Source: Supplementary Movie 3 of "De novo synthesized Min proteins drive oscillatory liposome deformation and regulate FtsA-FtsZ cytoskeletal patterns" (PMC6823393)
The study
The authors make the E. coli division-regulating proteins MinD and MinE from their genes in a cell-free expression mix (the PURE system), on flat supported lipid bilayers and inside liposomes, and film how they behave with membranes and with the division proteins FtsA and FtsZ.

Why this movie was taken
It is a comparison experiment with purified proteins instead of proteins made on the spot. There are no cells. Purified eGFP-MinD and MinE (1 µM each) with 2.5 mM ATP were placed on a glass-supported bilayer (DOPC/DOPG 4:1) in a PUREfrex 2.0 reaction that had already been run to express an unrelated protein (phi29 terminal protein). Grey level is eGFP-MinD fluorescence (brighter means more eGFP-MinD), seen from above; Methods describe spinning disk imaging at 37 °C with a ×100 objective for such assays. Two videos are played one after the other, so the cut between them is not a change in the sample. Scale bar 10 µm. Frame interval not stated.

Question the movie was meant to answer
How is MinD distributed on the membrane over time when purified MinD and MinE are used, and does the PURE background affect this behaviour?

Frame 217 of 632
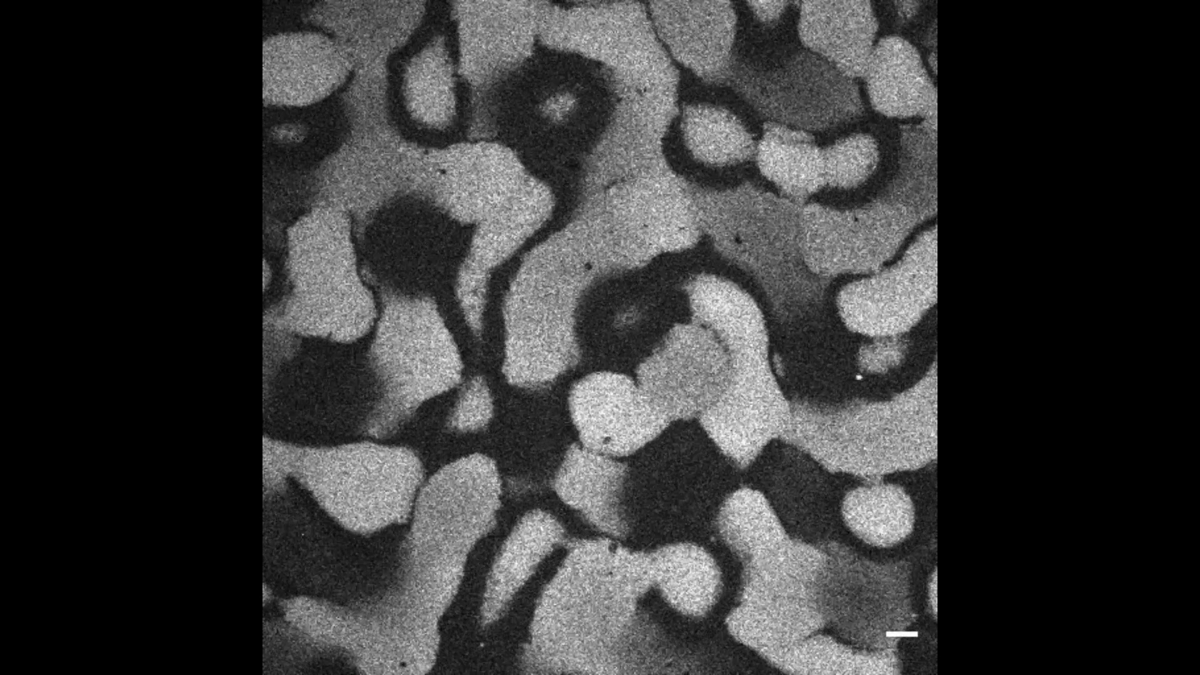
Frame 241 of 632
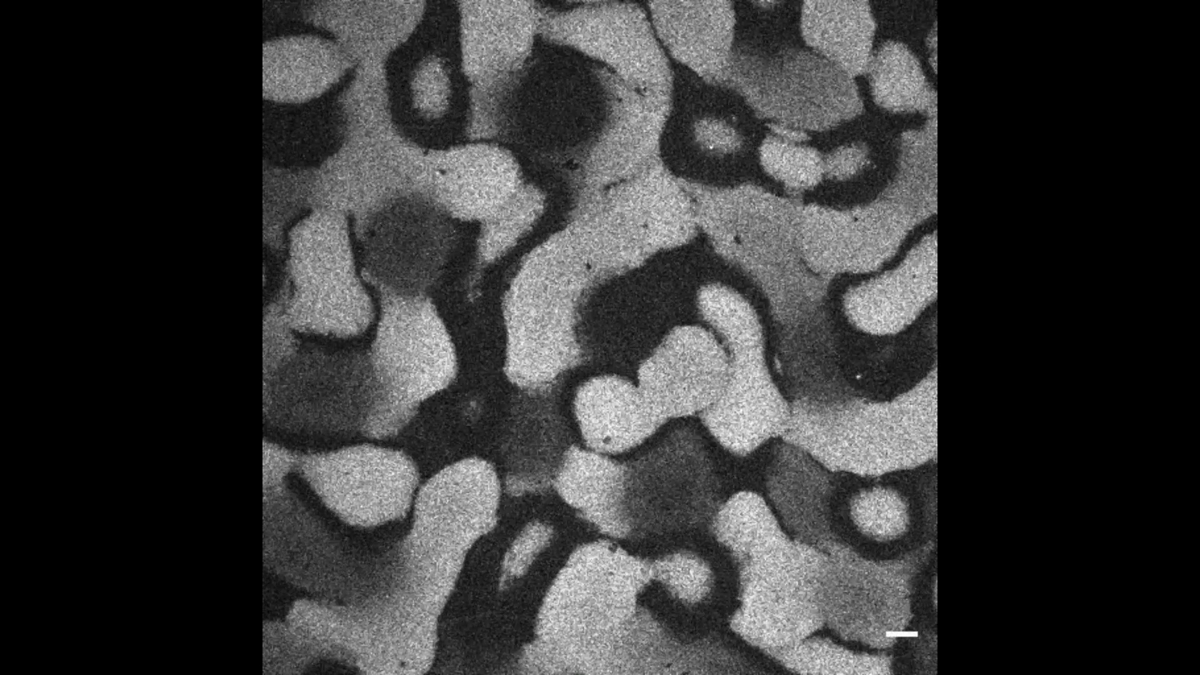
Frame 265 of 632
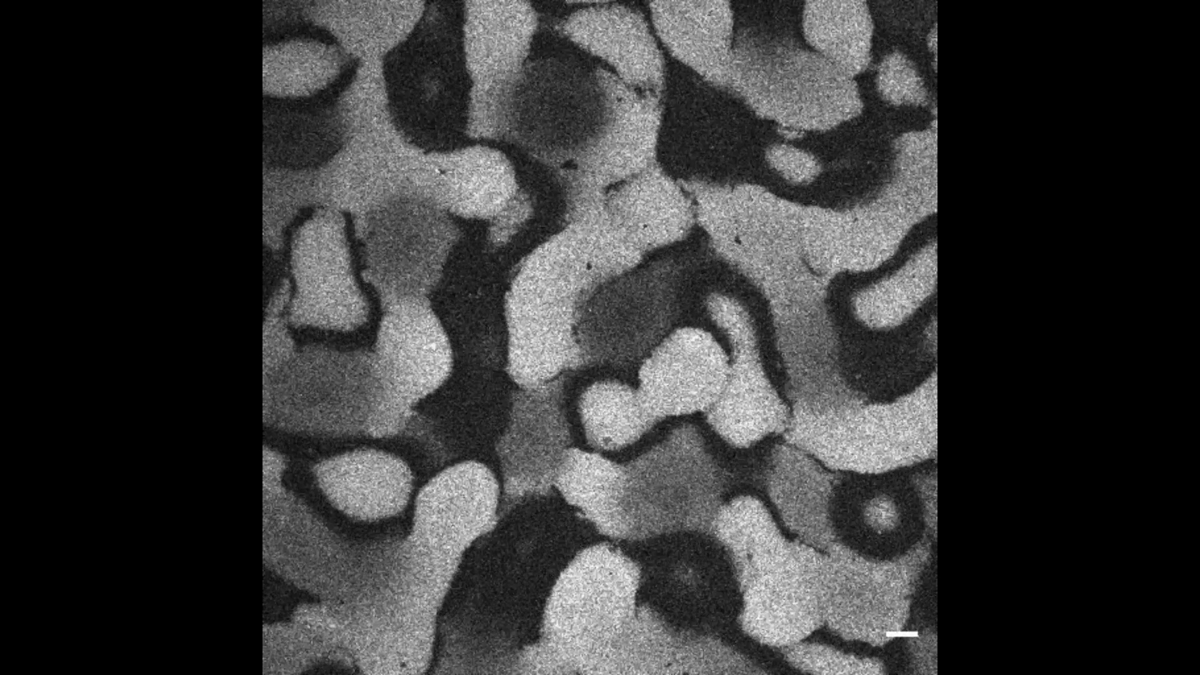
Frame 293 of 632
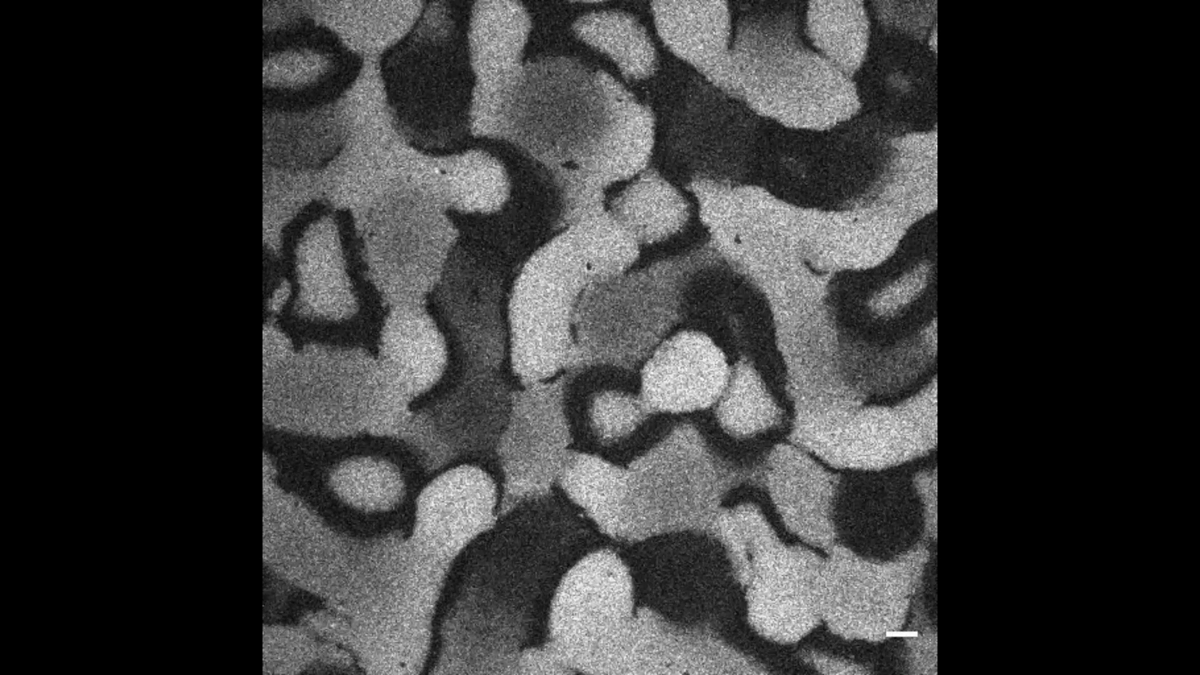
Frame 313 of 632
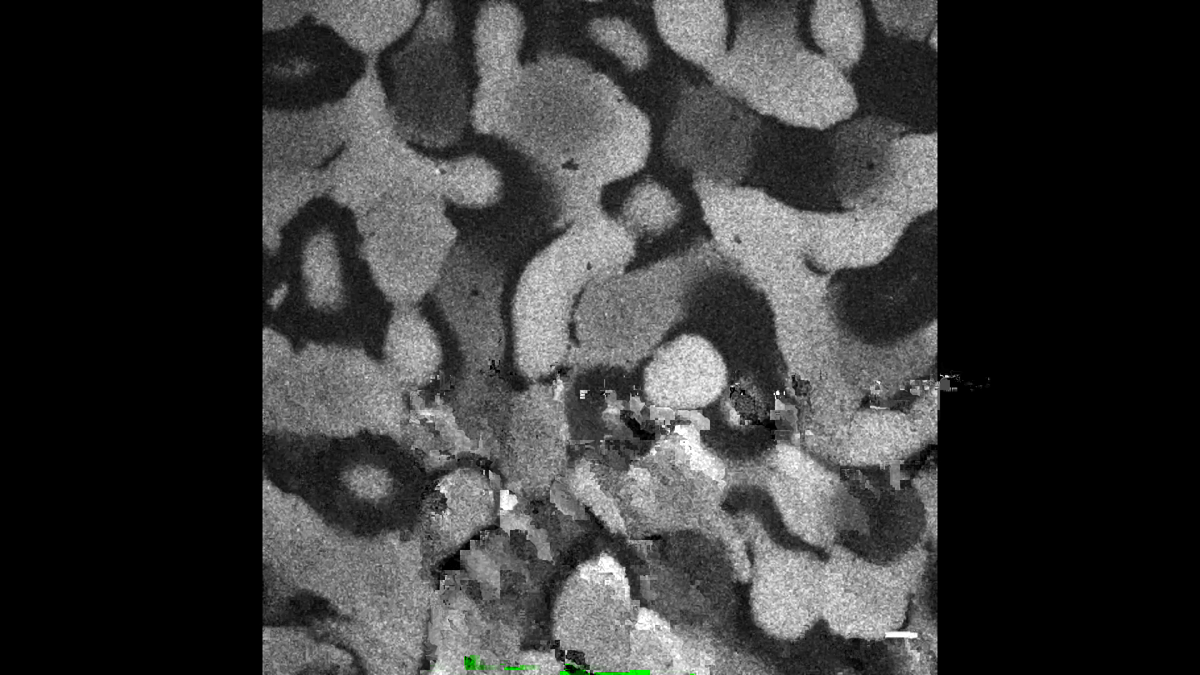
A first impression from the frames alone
Release takes the older side of a shared border and spares the younger side even at similar MinD density. Seen: a dark seam opens around the upper right of the central patch (213-247). The older right arm then thins, breaks down to a wedge and loses its tip, while the central patch keeps its outline beside bare membrane and stays dense (265-297). eGFP-MinD density is similar on the two sides by then, so MinD density alone does not predict which side is released. Established: MinE stimulates MinD hydrolysis and release. Inference: a slower hidden variable, probably the accumulated MinE:MinD ratio, stores the age of each patch.

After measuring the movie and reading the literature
Older protein patches leave before equally dense newcomers
In two filmed standing-wave patterns of the bacterial protein MinD, where touching patches were equally dense but had filled at clearly different times, the patch that filled first was almost always the one that emptied first.

The test that would settle the cause, MinE beside MinD across a seam, cannot be run: the movie shows only eGFP-MinD. What follows is about order of release, not its molecule.

MinD loads onto membrane, recruits MinE, and is driven off by it. Here the membrane is tiled by patches that load and empty out of step. The first reader saw an older arm lost beside a refilled patch that stayed. That is correct. The two sides were equally dense around frames 247-253 (175/178, then 185/167). The gap's arm-side edge then stood about 20 px from its start by frame 283, against 4 px for the patch edge. But by frame 265 the patch was clearly denser, the gap opened along a line that had never filled well, and the arm was also eaten from outside.

One seam could be chance, so I tested the field. Among touching, equally dense sides loaded 30-60 frames apart, the older left first in 24 of 24 seam regions. With distance to bare membrane and edge curvature matched it was 20 of 20; in Movie 2's expressed-protein standing waves, 33 of 33 and 24 of 24. Flipping the age map removed the effect (8-19 of 25-35 regions). The rule weakens to about 70% when ages differ by under 12 frames, and fails in Movie 2 at gaps near half a cycle (53%, 107 pairs). At matched density, older edges retreat faster. Young edges nearly stall here, but in Movie 2 they only slow.

So MinD amount alone does not set release. Distance to bare membrane is the best single predictor, meaning release spreads as a front, yet age adds to it (AUC 0.908 to 0.986; Movie 2, 0.910 to 0.970). MinD's own trend carries much of the same information: younger sides are rising, older ones flat or falling. A two-component oscillator does exactly this. The same MinD level occurs on the way up and on the way down, and neighbours that keep their phase lag empty in the order they filled.

Bound MinE is the natural second component. In mutant MinD standing waves MinE follows MinD, and a model explains the sharp rear edge by MinE accumulation. Here that is inference.

The source paper's Supplementary Fig. 7 is a still, and neither it, Fig. 2, Supplementary Fig. 6 nor the text read addresses release order. New is the matched measurement in two recordings; its result follows from known Min biology. Two-colour imaging at seams would test the MinE explanation.

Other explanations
1. MinD density alone: rejected as sole cause, <2%. AUC 0.603 and 0.573; dimmer side near chance, 0.46-0.52 here and 0.36-0.49 in Movie 2. It does correlate with edge speed (rho 0.40, 0.47).
2. Geometry (edge distance, curvature): strong contributor, and edge distance is the best single predictor (AUC 0.906). As the whole story 2%: with both matched, older still goes first in 20/20 regions here and 24/24 in Movie 2. Residual: nearer-edge-first stayed 63-72% even in the first edge-matched set, as matching is to within 2 sub-pixels; curvature is a local bright-area proxy.
3. Pre-existing low-density line at the seam: explains where the gap opens, not why it widens almost only into the arm. 85% as contributor, <5% as whole.
4. Local supply through the bulk, or released MinD rebinding on the younger side: compatible, 30% as contributor; not testable in one channel.
5. Fixed membrane defects or domains: 3%. Sites load and empty in turn, but this recording is shorter than one full cycle, so site heterogeneity is not fully excluded here; Movie 2 covers more than one cycle.
6. Drift, bleaching, saturation, splicing: <1%. Corrupted frames from 305 on were excluded from seam and edge tests after the first event map.

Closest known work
Nearest: PMC8155659 (opened), two-colour standing waves of a MinD mutant on flat membrane: MinE follows MinD in attachment and detachment. Same: MinD-then-MinE cycle at a site. Differs: mutant MinD; no density-matched comparison across a seam in the passages read.
PMC3854456 (opened): model in which MinE density rises until detachment exceeds attachment, and MinE accumulation sharpens the trailing edge. Same mechanism, for travelling waves.
PMC10691731 (opened): fits two-colour time courses; describes flow-cell work where MinE first stabilises, later destabilises MinD. Near-homogeneous oscillations, no seams.
PMC8175580 (opened): standing wave chaos with fronts moving from low- to high-density regions. Same kind of front; no age analysis in passages read.
PMC5473585 (opened): MinE lingering and its disputed role in blocking MinD reattachment.
PMC9177070 (not opened; abstract start): MinD binding/dissociation balance selects wave mode.
Left as new: the density-, edge- and curvature-matched measurement that loading age orders release at seams, in wild-type eGFP-MinD and in expressed MinDE. The original two-colour flow-cell papers were not found by search and not opened, so they may hold a closer match.

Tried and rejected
Fixed dwell clock: dwell was 104-210 frames (5-95%), censored by the short record, so no constant lifetime is claimed. Geometry in place of age: edge distance was the best single predictor, but age survived edge and curvature matching. Density alone: rejected. 'Young edges stall' as a general rule: rejected, since Movie 2 young edges move. Steady rise with age to the oldest class: not shown, since membrane of unknown older age did not retreat fastest. Age gaps >60 in Movie 2 failed (53%) and are treated as cycle-ambiguous, an explanation not separately tested. Frame interval is unstated, so speeds are per image. Not run because no channel exists: MinE:MinD across a seam.

